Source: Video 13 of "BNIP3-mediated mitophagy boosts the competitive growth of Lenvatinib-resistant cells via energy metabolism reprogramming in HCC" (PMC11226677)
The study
The authors grow human hepatocellular carcinoma cells that are resistant to the drug lenvatinib together with drug-sensitive cells, and ask how the two populations affect each other and whether energy metabolism plays a part.

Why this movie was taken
It is one of three matched co-culture movies: untreated, low glucose, and calcitriol (this one). Lenvatinib-resistant Huh7R cells, which carry no fluorescent label, were plated 1:1 with sensitive Huh7m cells, which stably express mCherry (red). Calcitriol (12.5 µg/mL), which the authors use as an agonist of oxidative phosphorylation, was added. Red marks Huh7m cells; the grey transmitted-light image shows all cells. Single panel with black side margins; high-content imaging system, 10X objective. Imaging began after cell attachment and lasted 48 h, one image every 30 min according to the methods; the file has more frames than this implies, so the time per movie frame is uncertain. No clock or scale bar is visible in the first and last frames.

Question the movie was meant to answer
With calcitriol present, how do the number and appearance of the red and the unlabelled cells change over time?

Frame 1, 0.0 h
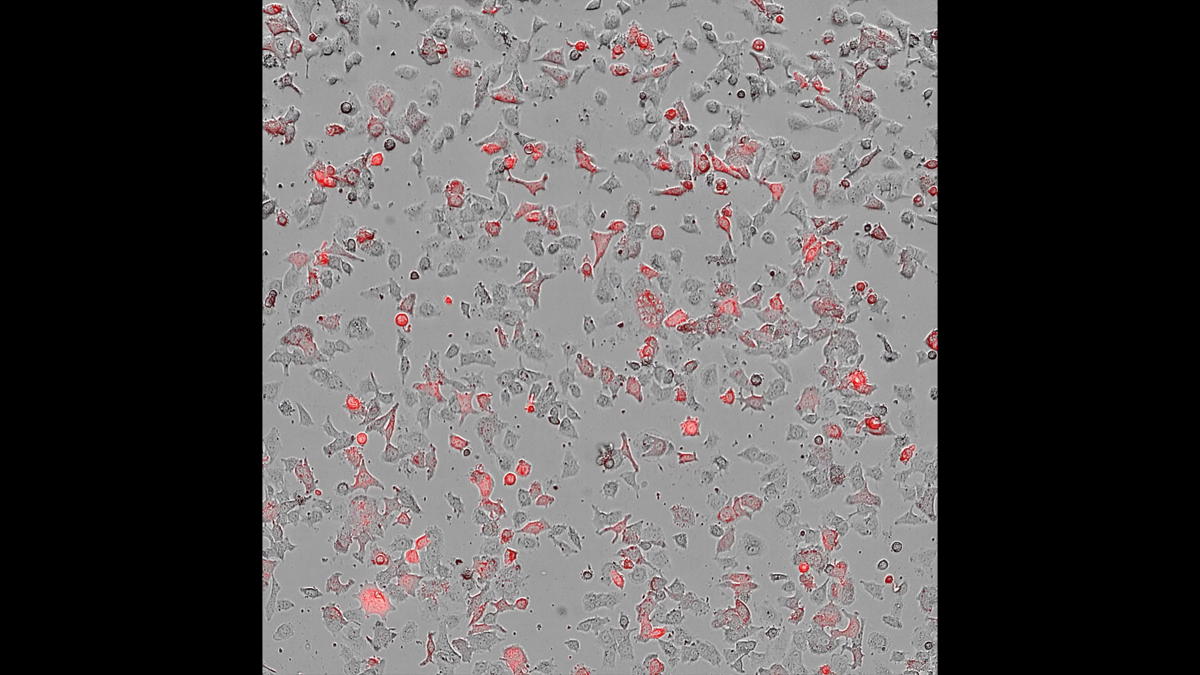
Two versions of one liver cancer line share a dish here and may compete for space, nutrients and survival signals. Lenvatinib inhibits receptor kinases including the FGF receptors, on which Huh7 growth partly depends; Huh7R cells have adapted to it, while Huh7m cells remain sensitive and carry mCherry. Huh7 cells are typically glycolytic but keep working mitochondria, so pushing oxidative phosphorylation could change which population holds its ground. Calcitriol is the authors' tool for this, but it also activates the vitamin D receptor, and 12.5 µg/mL (about 30 µM) far exceeds physiological levels, so receptor-driven or toxic effects could contribute.

At the start, both populations have attached and are intermixed, mostly spread as polygonal or spindle-shaped cells in loose islands, with ample bare substrate for migration and division. Huh7m cells vary widely in mCherry, probably through uneven expression and cell thickness; a few are very large and flat, possibly polyploid. Unlabelled cells seem to outnumber clearly labelled ones despite 1:1 plating, though dim Huh7m cells may be missed. Scattered rounded cells occur in both populations and could be dividing, dying or still spreading. One frame cannot separate these, nor show any competition or drug effect yet.

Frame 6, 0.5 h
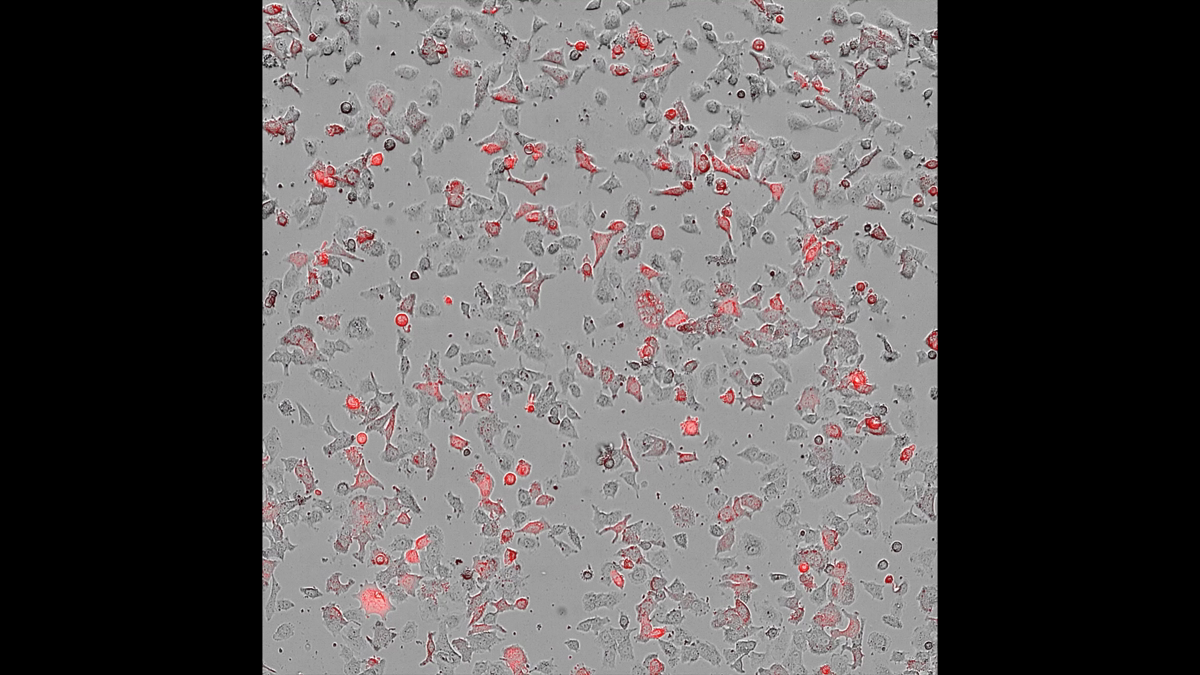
Neither population changed visibly over this interval. The Huh7m and unlabelled Huh7R cells keep the same outlines, neighbours and mCherry levels, and no cell divides, detaches, or newly rounds up or spreads. Even fine details, such as the granules inside spread cells and the tips of thin protrusions, stay in place. Live, attached cells normally shift their edges and organelles within minutes, so such complete stillness more likely means that one acquired image is repeated in the file than that calcitriol has halted the cells.

The unchanged rounded cells therefore cannot yet be sorted into dividing, dying or still-spreading ones, because little or no real time may have passed. For the same reason, this stretch says nothing about whether calcitriol is tolerated or whether either population is gaining ground; it only confirms the starting state.

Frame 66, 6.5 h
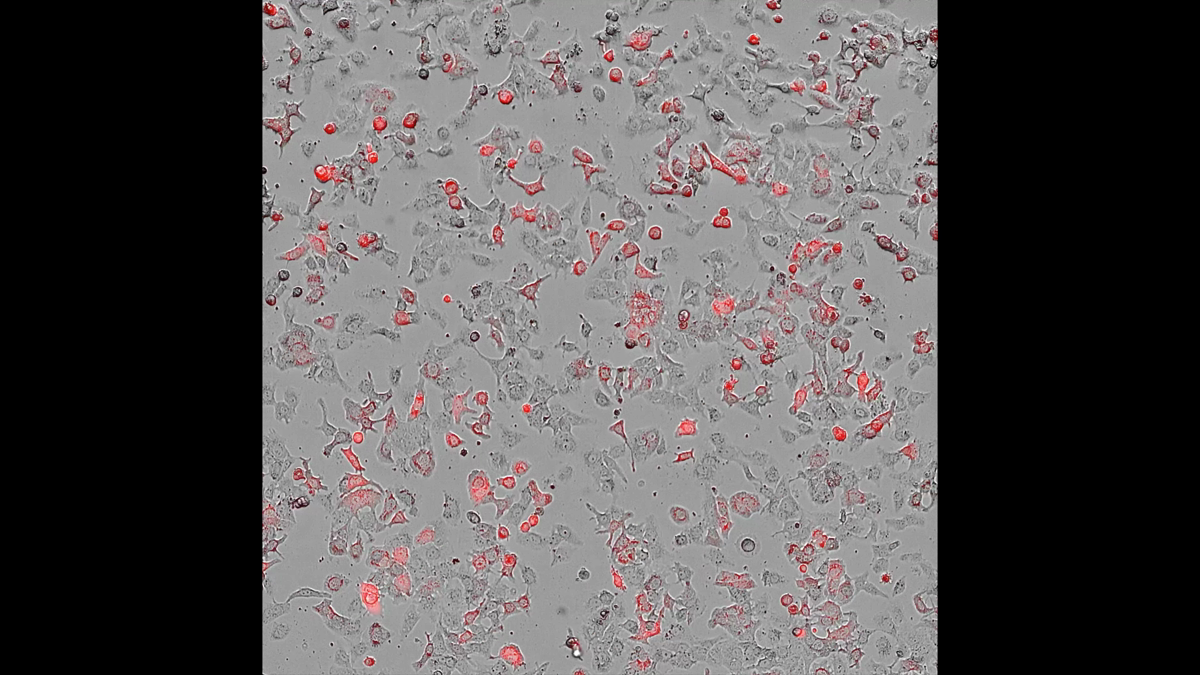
Both populations are now active: cells crawl, change neighbours and flatten, moving on in half-hour steps, so the earlier stillness was one held image. Many unlabelled cells, mostly Huh7R, spread into thin, granular sheets that close gaps in the islands, so calcitriol has not stopped actin-driven spreading or adhesion. Wider coverage need not mean more cells.

Huh7m cells are also cycling. One below centre rounds up at 1.1 h and is a touching pair at 1.6 h; another at upper left splits at 2.6 h and dims as its daughters flatten. The very large lower-left Huh7m cell becomes a ball at 3.1–4.0 h, shrinking its outline by about 40%, then forms four lobes at 4.1 h that stay together and flatten again as one cell by 6.1 h. That is most likely multipolar mitosis with failed cytokinesis, as polyploid giant cancer cells can do (PMC9957731).

Beside the vacuolated Huh7m cell, a polygonal neighbour collapses into blebbed lumps by 1.5 h and is largely gone by 3.5 h, as expected for apoptosis. Others stay round throughout, suggesting arrest or weak attachment. Selective loss is not established.

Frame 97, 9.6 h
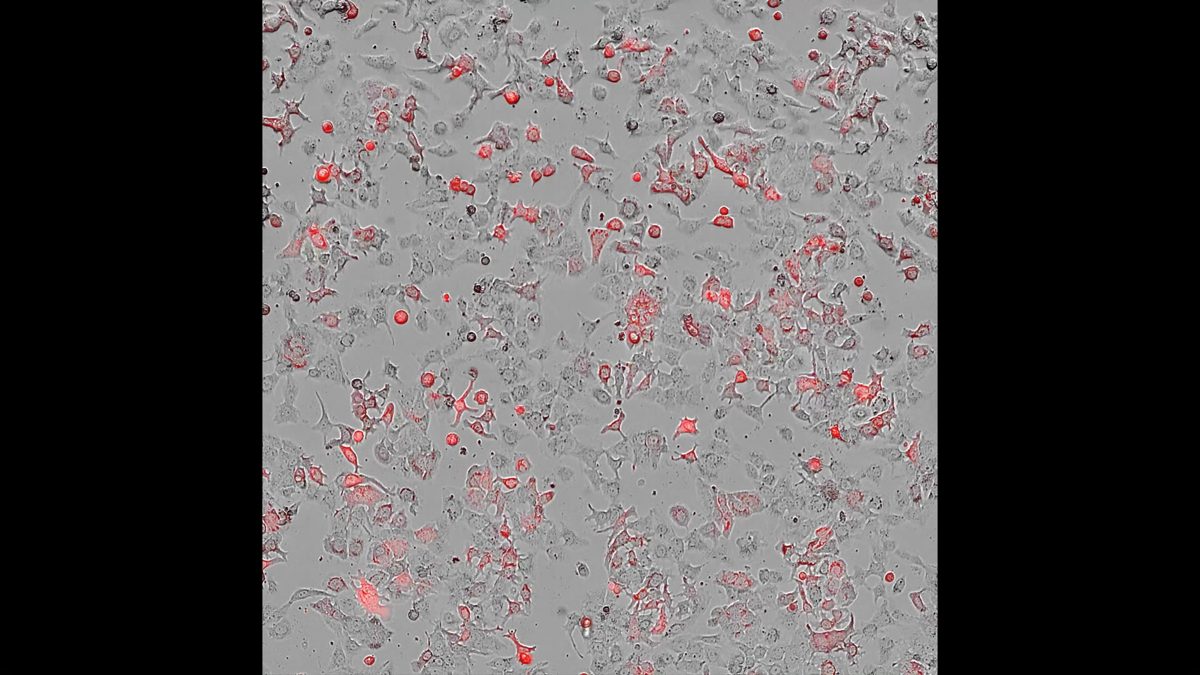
Huh7m cells are remodelling, dividing and regaining adhesion rather than simply disappearing. Several that were compact flatten and extend protrusions, and their mCherry dims as they thin, supporting the earlier guess that rounding concentrates the signal. Some of the early rounding was therefore slow attachment or reversible stress. Others stay round throughout.

New rounding is at least partly mitotic. One flat Huh7m cell is a ball by 8.1 h, two-lobed at 8.6 h and flat again by 9.1 h, as expected for cytokinesis and re-adhesion. A Huh7m ball at upper left becomes a close pair by 9.6 h, and another there is large and round by 9.1 h and remains so. Two touching Huh7m cells at upper left become a chain of at least three compact lobes by 8.5 h, which could be division, possibly multipolar, or blebbing. An unlabelled round cell turns dark and blebbed around 7.1–7.5 h, then becomes a flat, granular patch that persists to 9.6 h, so it more likely respread than ruptured.

Unlabelled cells, probably mostly Huh7R, continue to spread and keep contact with Huh7m neighbours. Calcitriol still permits cytoskeletal remodelling and Huh7m division, with no clear winner yet.

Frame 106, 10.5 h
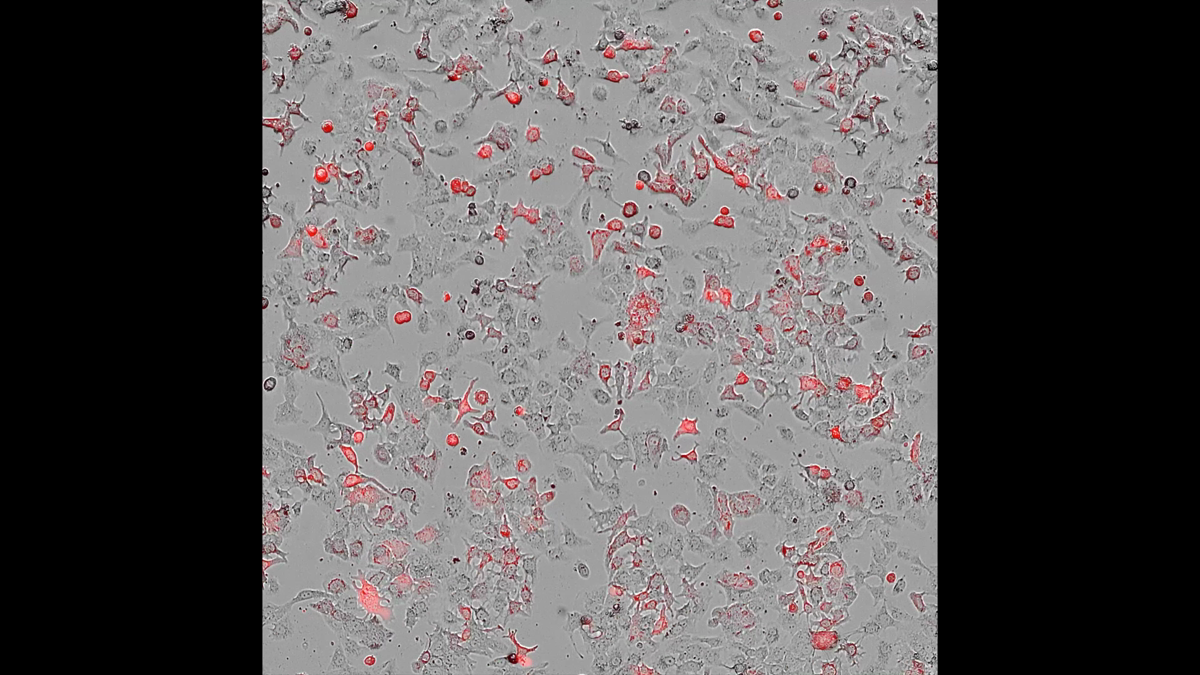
Both populations are still rounding up, and Huh7m cells keep dividing, so calcitriol has not blocked the cell cycle outright. A large, round Huh7m cell near the left-hand islands becomes two equal, touching lobes, as expected when the actomyosin ring pinches the cell at cytokinesis. Other round Huh7m cells resolve into close pairs, probably daughters too.

A very broad Huh7m cell pulls into a compact body, and several unlabelled cells also round up. These could be entering mitosis or losing adhesion. One spread cell that looked unlabelled shows mCherry once round, supporting the concern that dim Huh7m cells are being missed.

A dark, round unlabelled cell breaks into irregular clumps. Apoptosis would do this, but a cell leaving mitosis can bleb just as vigorously, so death is not yet shown. These changes all appear together between 10.0 and 10.2 h, with stillness on either side, because each acquired image is held for half an hour; the speed of individual steps cannot be read. Neither population clearly gains ground.

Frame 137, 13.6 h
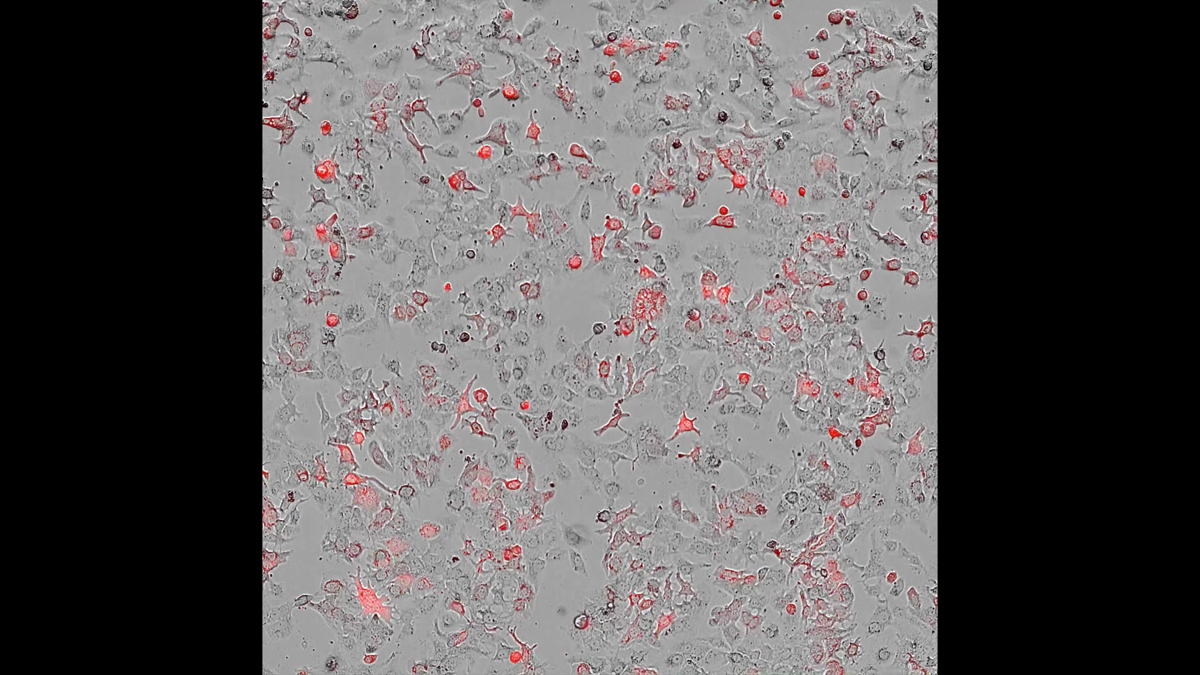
Both populations are completing divisions, so mitosis accounts for more of the earlier rounding. The two-lobed Huh7m cell separates into daughters that flatten side by side by 12.0 h, their mCherry dimming as they thin and rebuild adhesions. A large oval Huh7m cell becomes compact and bright at 11.0 h and is a pair by 11.5 h. The very broad Huh7m cell that had pulled in forms three or four lobes at 11.1 h, which flatten as touching cells or lobes by 12.1 h, as expected for multipolar mitosis. Among unlabelled cells, probably Huh7R, one round body resolves into two at 11.5 h and another at 13.6 h. Calcitriol therefore blocks the cycle in neither line, though it could still slow it.

The dark unlabelled cell that broke into clumps becomes a flat, granular patch by 11.5 h, so it probably blebbed while leaving mitosis rather than dying. Other cells remain round throughout, including a dark unlabelled one, too long for normal mitosis if the labels hold; arrest or dying is likelier. A dark, fragmented clump among the lower islands suggests death. Huh7m cells persist across the field, and gains and losses leave no clear winner.

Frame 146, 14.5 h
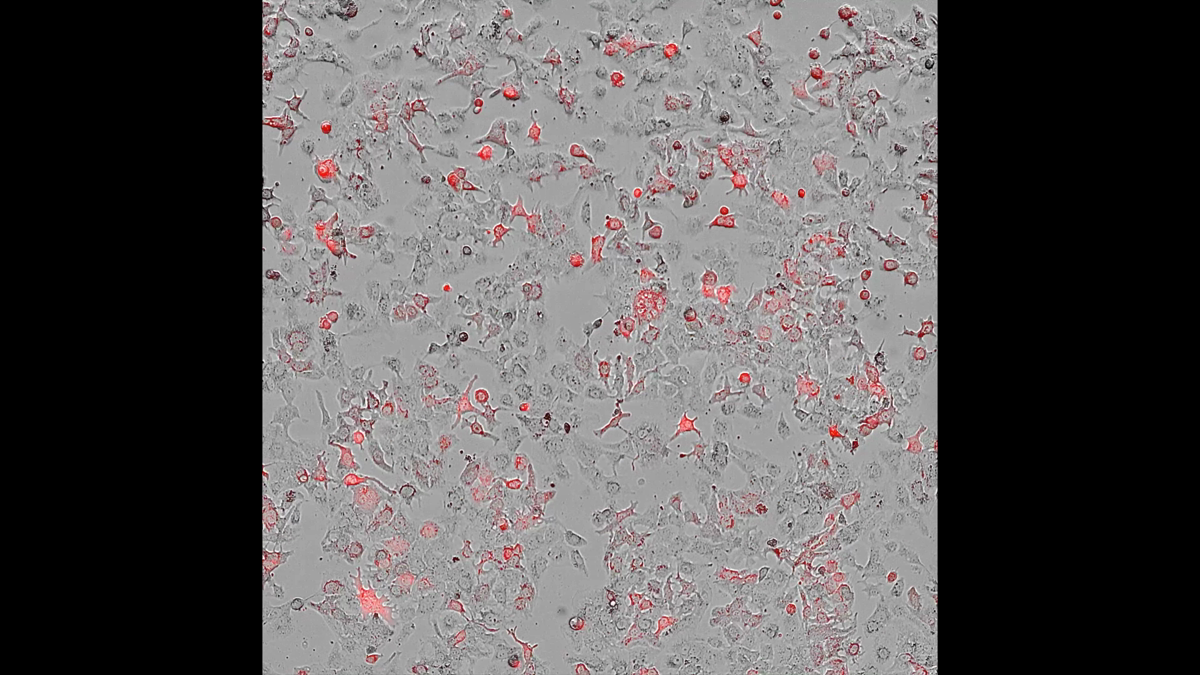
Some Huh7m cells keep cycling while others lose their hold on the substrate, so this population is turning over rather than simply collapsing. At the left edge, a round Huh7m cell becomes two touching lobes by 14.2 h, as expected for cytokinesis. At the lower edge, the bright, round Huh7m cell is replaced by a dark, round body with only a rim of mCherry beside it. It is probably the same cell, now loose enough to shift between the two exposures, although loss of mCherry through membrane rupture is also possible. Elsewhere, a Huh7m cell in an upper island contracts into a bright ball, either entering mitosis or rounding under stress.

Unlabelled cells, probably mostly Huh7R, are rebuilding adhesions: a close, round pair left of centre flattens and sends out processes, probably as daughters leaving mitosis. A neighbouring dark cell stays round, so recovery is not universal. These changes appear in one step between 14.0 and 14.2 h, so their speed cannot be read. Neither population clearly gains ground.

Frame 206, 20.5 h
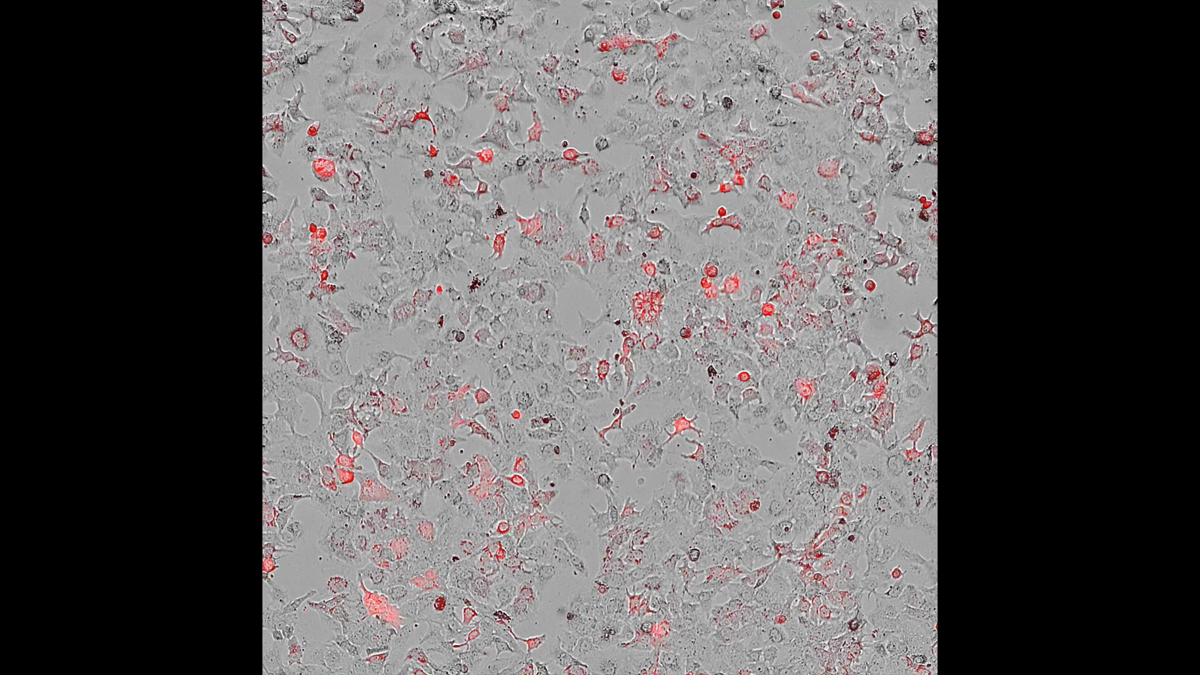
Both populations are still turning over, with Huh7m cells dividing, respreading and dying in the same field. At the edge of the right-hand island, two Huh7m cells round up and give a row of small round bodies by 16.5 h. These flatten into dim, polygonal cells by 17.5 h, as expected when daughters rebuild adhesions after cytokinesis. A bright Huh7m cell in the island above becomes a close pair by 15.5 h, but its probable daughters stay compact, so re-adhesion is uneven.

A nearby round Huh7m cell is gone by 17.5 h, probably detached. Dark, shrunken clumps have appeared elsewhere, some with faint mCherry, suggesting that Huh7m cells are among those dying. Another round Huh7m cell sits on a spread neighbour throughout, too long for normal mitosis.

Unlabelled cells, probably mostly Huh7R, spread further into thin sheets and narrow the gaps. Huh7m cells look less conspicuous, but flattening and dilution at division could dim mCherry, so this does not by itself show selective loss or a calcitriol effect.

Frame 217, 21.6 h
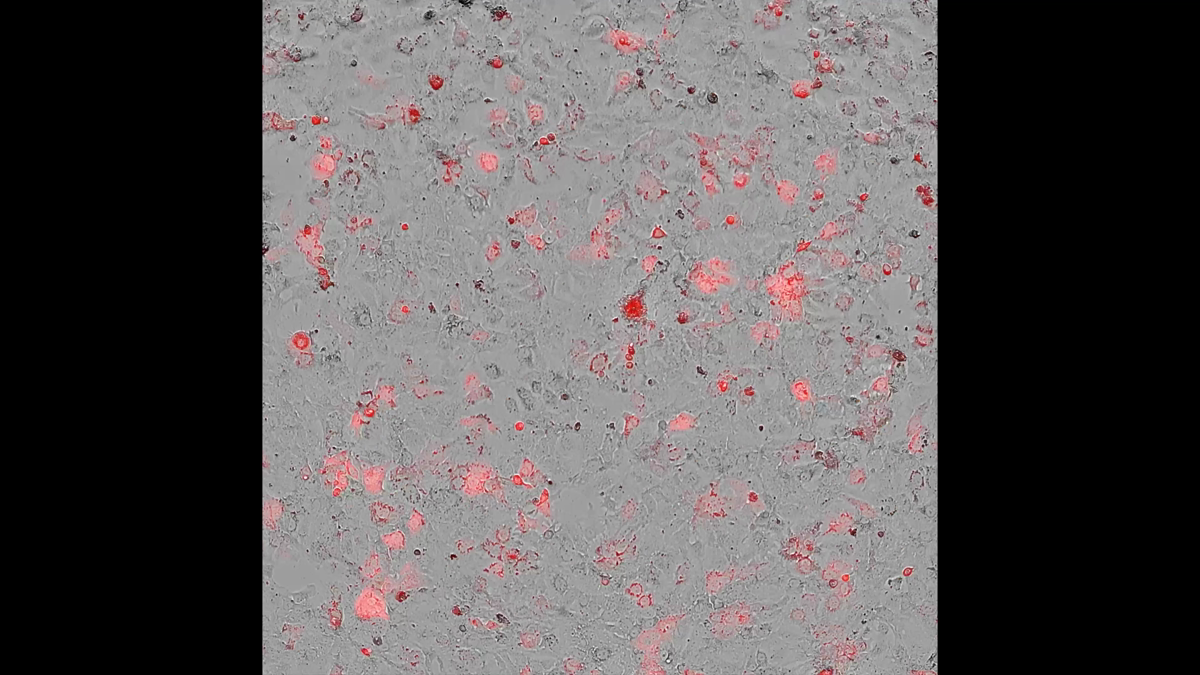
The last step shows the co-culture closing into a nearly continuous sheet, too large a change for minutes, so hours of culture are probably missing between 21.4 and 21.6 h. The Huh7m pattern changes as much in this step as over about 10 h of earlier imaging, though refocusing could account for part. The untreated and low-glucose co-cultures jump at the same point, so it reflects an interruption of the experiment, not calcitriol. Large Huh7m cells still lie in matching places, so it is the same field. Unlabelled cells, probably mostly Huh7R, now fill most gaps as thin, flat cells, consistent with spreading plus growth.

Before this, a compact Huh7m cell in the right-hand island divides into two lobes by 20.7 h, and the lobes dim and flatten by 21.2 h, probably as daughters re-adhere. After the jump, several Huh7m cells form broad, bright patches, whereas the very large, vacuolated one has shrunk into a dense, dark-edged body, probably dying. Scattered dark, round bodies suggest wider death. Visible mCherry area rises from about 10% to 15% of the field in one step, here and by different amounts in the other two movies, so this brightening cannot be read as more cells.

